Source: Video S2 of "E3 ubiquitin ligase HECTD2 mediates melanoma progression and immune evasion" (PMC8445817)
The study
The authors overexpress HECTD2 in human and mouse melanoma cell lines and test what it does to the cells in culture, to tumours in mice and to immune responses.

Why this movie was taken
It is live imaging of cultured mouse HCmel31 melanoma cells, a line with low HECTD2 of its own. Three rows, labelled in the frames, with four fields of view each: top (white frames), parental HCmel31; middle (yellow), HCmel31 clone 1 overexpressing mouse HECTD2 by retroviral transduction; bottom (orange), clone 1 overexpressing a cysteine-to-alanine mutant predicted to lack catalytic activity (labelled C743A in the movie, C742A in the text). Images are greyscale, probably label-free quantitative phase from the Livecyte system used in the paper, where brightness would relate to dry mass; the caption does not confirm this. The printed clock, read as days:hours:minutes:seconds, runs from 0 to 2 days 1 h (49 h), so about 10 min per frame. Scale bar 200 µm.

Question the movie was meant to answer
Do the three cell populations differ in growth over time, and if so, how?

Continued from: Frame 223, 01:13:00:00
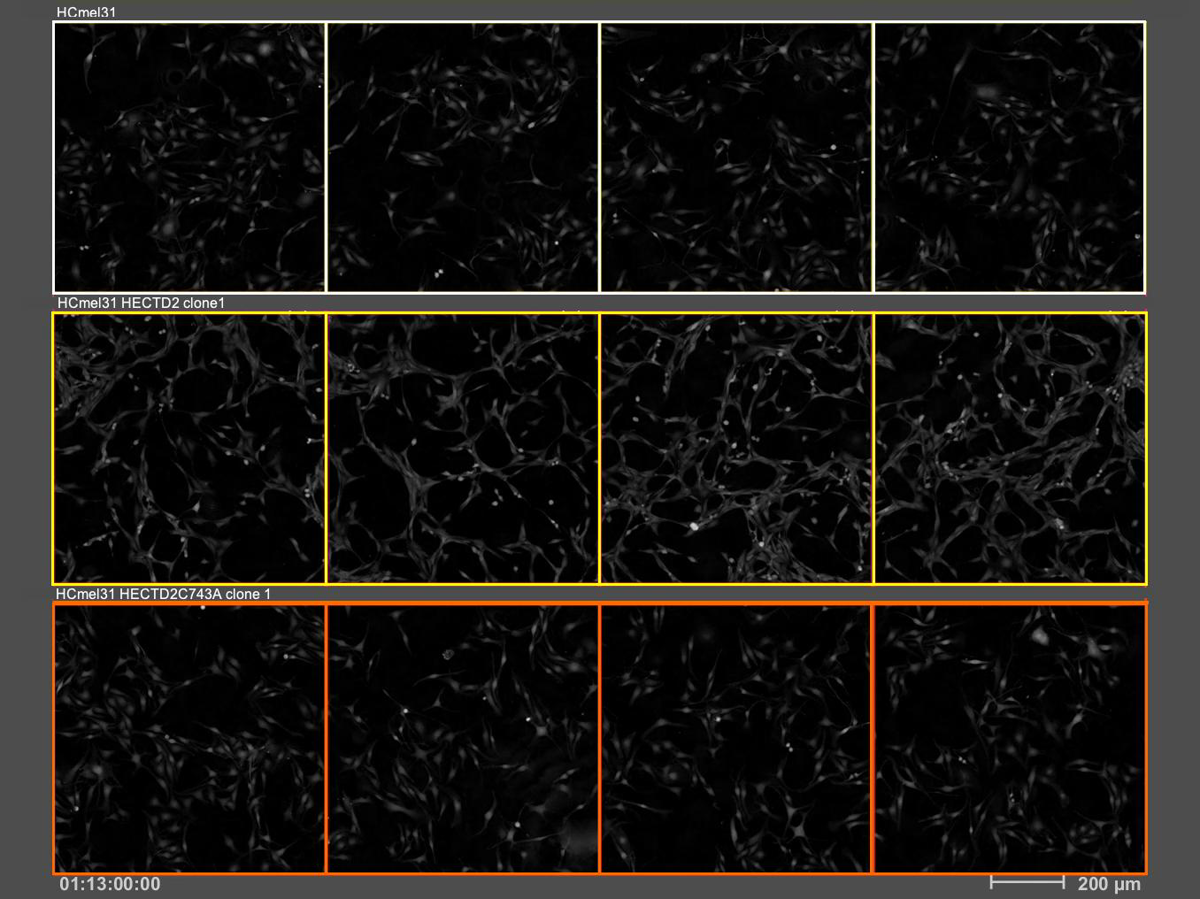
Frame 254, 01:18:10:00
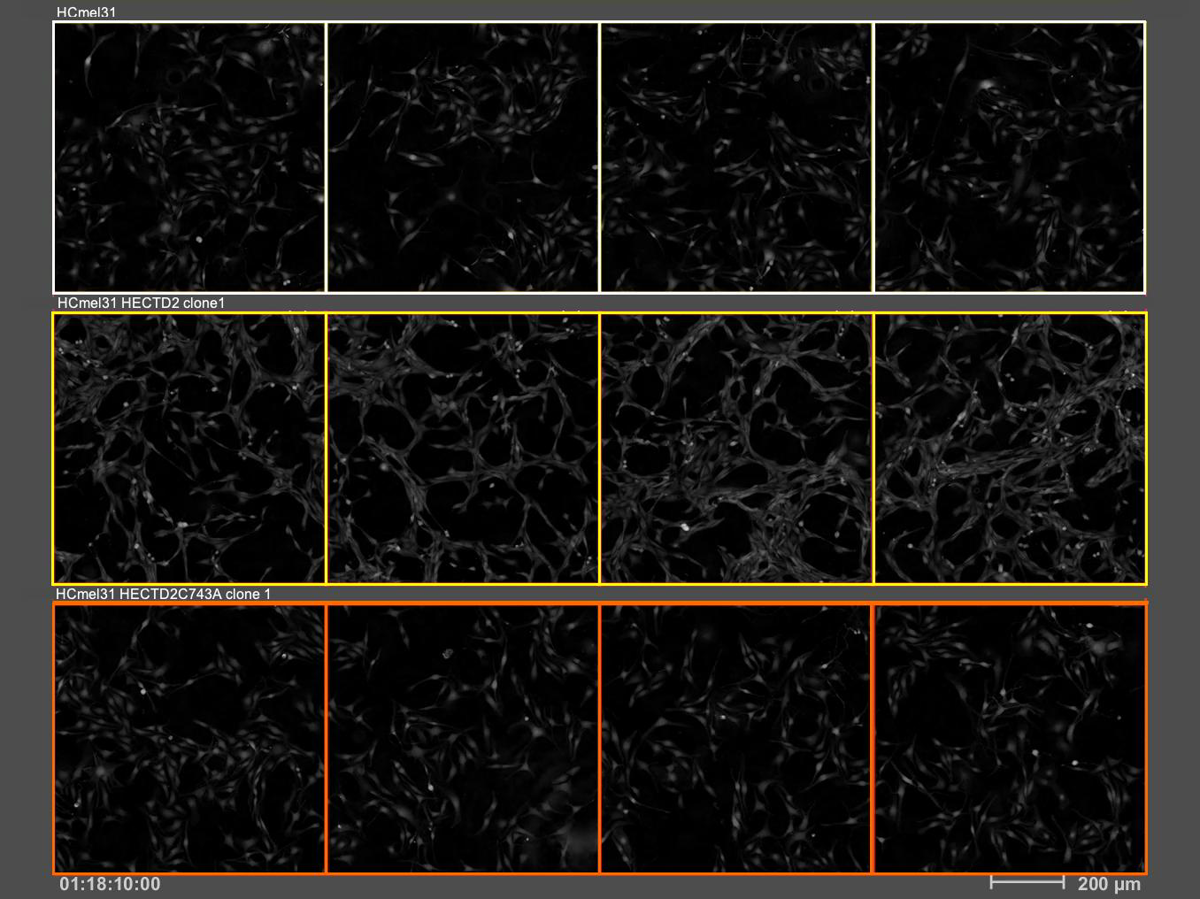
The HECTD2 cells are now consolidating their mesh into broader multicellular bands, so the fine subdivision I described last time was partly transient. In the fourth field, neighbouring strands merge over about three hours into a wide band of aligned, elongated cells, and the dense lower patch of the third field fills towards a sheet. Division probably adds cells along the strands, while adhesion and mutual alignment pack them together. Several surviving gaps keep smooth, curved borders, as expected if the surrounding cells pull on one another under actomyosin tension.

Bright, round cells and pairs continue to come and go, but become fewer in the third field after the first two to three hours. Signal there grows somewhat more slowly than in the other HECTD2 fields, so crowding may be starting to slow division, though a chance fluctuation is equally possible. Overall the HECTD2 row still gains nearly 30% in about five hours, against about a tenth in the others.

Parental and mutant cells fill modestly as spindles in loose or locally crowded, aligned groups, still without comparable bands. The large fourth-field mutant cell that rounded and became three-lobed has resolved into three flat bodies lying side by side, which supports division into three, although no nuclear marker shows what each inherited. The persistent third-field HECTD2 cell remains bright and unspread, so it is not progressing through a normal mitosis.

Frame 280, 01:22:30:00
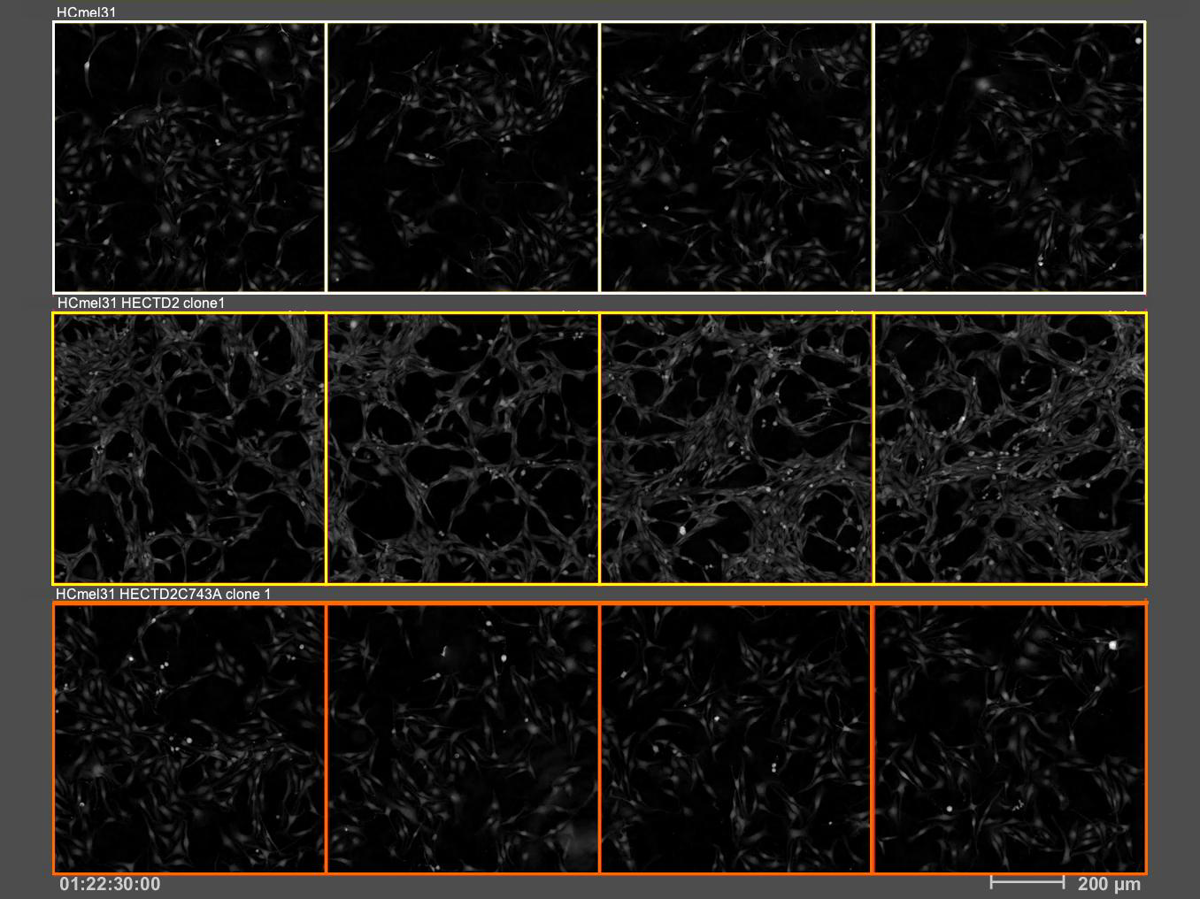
The HECTD2 cells keep dividing inside their densest bands, which weakens my suggestion that crowding was slowing division. In the third and fourth fields, bright, round cells and pairs keep appearing among the packed cells and are more numerous at the end, including along the fourth field's wide band. Most do not persist, as expected of mitosis, though some small bodies could be dying cells. The bands thicken towards patchy sheets, and the first field's upper corner also packs in. Larger gaps remain open, so new cells probably stay largely attached to neighbours, with tension helping hold the borders.

Parental and mutant cells also form round pairs but remain spindles in loose or aligned groups and fill only modestly, so the difference in growth persists. In the fourth mutant field, a second large, flat cell draws in from about 44 h and becomes compact and very bright at the end. It is a neighbour of the large cell that rounded earlier, whose three flat products stay spread. This new rounding could be mitotic entry, detachment or early death, which its duration should help separate. The persistent third-field HECTD2 cell is still unspread.

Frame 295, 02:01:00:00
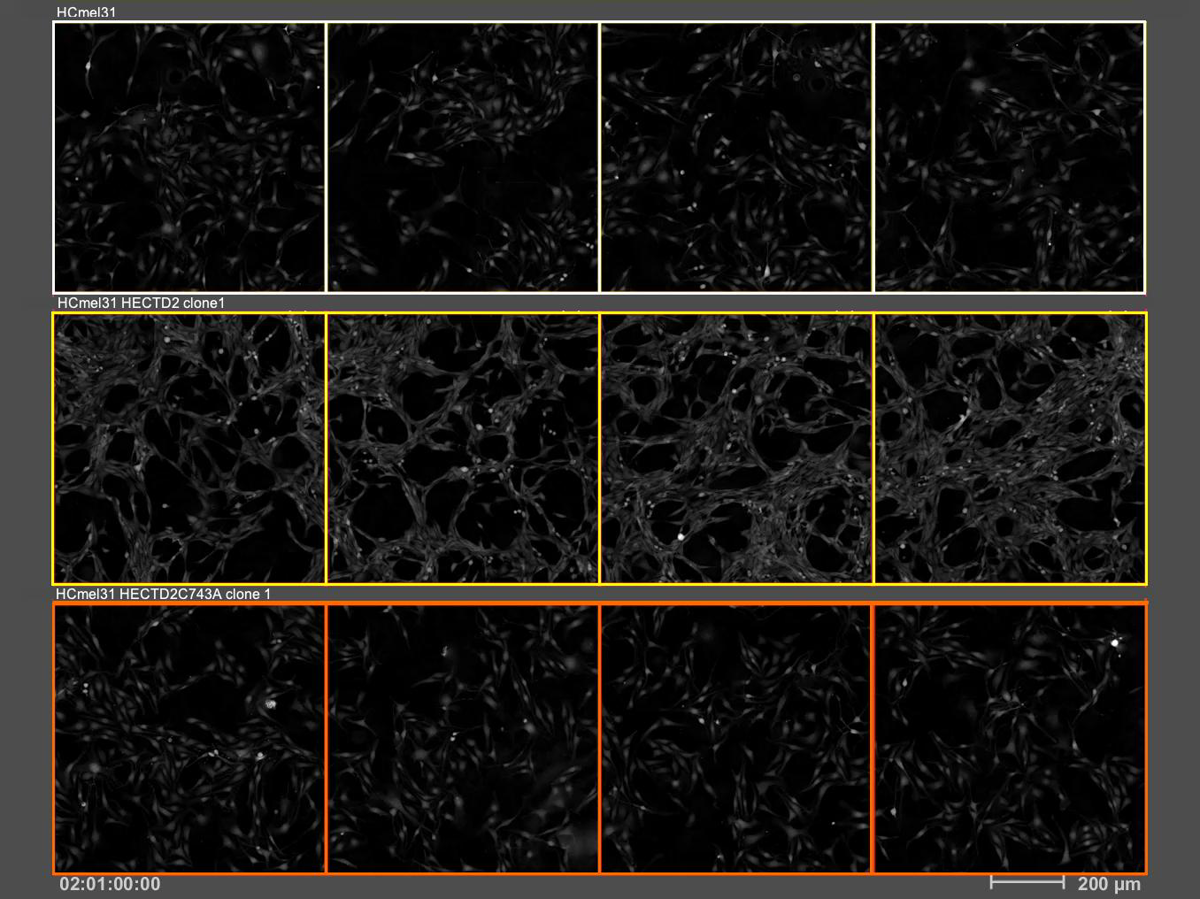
The HECTD2 cells are still dividing and consolidating at 49 h, with no clear plateau. In the second field, cords thicken and tighten around smooth, rounded gaps, as expected of adherent cells pulling on one another. Round pairs keep appearing along them, and two large, bright cells round up and are gone within about one to two hours, consistent with mitosis. The fourth field's band broadens towards a sheet. The persistent third-field cell ends compact and very bright, still unspread, so arrest or death is now more likely.

Parental and mutant cells change little and remain spindles, loosely spread or in aligned groups. The fourth-field mutant cell that rounded last time stays bright throughout, about two and a half hours, with small bright bodies beside it, which argues against normal mitosis and makes detachment or death more likely. Large bright bodies appear suddenly in the first mutant field and differ in position 20 minutes later, so they are probably loose cells.

Overall, HECTD2 cell counts rise about six- to sevenfold and total signal about tenfold from a sparser start, while parental and mutant fields both reach about 2.6 to 2.8 times their starting count and 2.5 times their signal. This supports a requirement for ligase activity, although clonal variation, unknown expression levels and undercounting in dense cords limit the conclusion.

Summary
All three melanoma populations attach, spread and divide, but cells overexpressing active HECTD2 grow much faster and build a different, denser culture. At 0 h they are sparse, with narrow spindles and bright clumps. By about 12 h they have spread into angular shapes whose processes touch neighbours; at least one large shape was a packed group, since it broke up near 14 h into small cells that rounded and paired. Short-lived round cells and pairs, probably mitoses, recur throughout. By about 25 h the cells form branched multicellular cords, and by 42 h these thicken into bands around smooth-edged gaps. Adhesion and actomyosin tension probably shape this network, while division fills it. At 49 h it is becoming patchy sheets, with no clear plateau.

Parental and C743A cells also divide, but remain spindles in loose or aligned groups and fill more slowly. HECT ligases need their catalytic cysteine to transfer ubiquitin, so the resemblance fits a requirement for ligase activity. The movie shows neither ubiquitination nor any substrate.

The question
Largely answered for these clones. HECTD2 cells start sparsest (00:00:00:00), draw level by about 13 to 18 h, and finish densest in all four fields (02:01:00:00), with about 330 countable cells per field against about 170 in each other row. From 12 h their total signal doubles about every 14 h and their count about every 19 h, against 35 to 37 h for both measures in parental and C743A cells. Growth is close to exponential throughout, so the difference is one of rate, not of a late burst. Short-lived round bodies are about 1.5 times as frequent per counted cell in HECTD2 fields, which favours faster division, but lower death or better attachment could contribute.

The exact size is uncertain. Early clumps and late cords hide HECTD2 cells, and signal equals dry mass only if the images are phase. One clone per construct and unknown protein levels leave clonal and expression differences open.

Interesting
First, HECTD2 cells form cords that the other rows lack. HECTD2 may alter adhesion, matrix or contractility as well as growth. I am confident of the pattern, but not its cause. Human IGR1 cells with HECTD2, in the paper's other movie, become dense over four days without such cords, so they may be specific to this line or clone. Density-matched cultures of several clones, inducible HECTD2, and cadherin or myosin inhibition would test this.

Second, the HECTD2 culture mixes broad shapes with small round or spindle cells in the gaps. Some broad shapes are groups of small cells, so the mixture may partly reflect packing rather than separate phenotypic states. I am moderately sure of this. A membrane or nuclear label with lineage tracking and melanoma state markers would separate these explanations.

Third, a few cells suggest abnormal division. A HECTD2 cell low in the third field rounded near 20 h, split in two at 22.5 h, rejoined within about 40 minutes and never respread, whereas an older round cell beside it did recover. A large mutant cell rounded near 36 h and became three flat bodies, as in a multipolar division; a large parental cell rounded and respread as one. These could reflect failed cytokinesis and polyploidy, which is linked to multipolar division in other cancer cells [PMC6721694]. My confidence is moderate for the shapes and low for the cause. Because such cells occur in all rows, they need not depend on HECTD2. Histone, spindle and death reporters, followed by DNA content measurement, would test this.

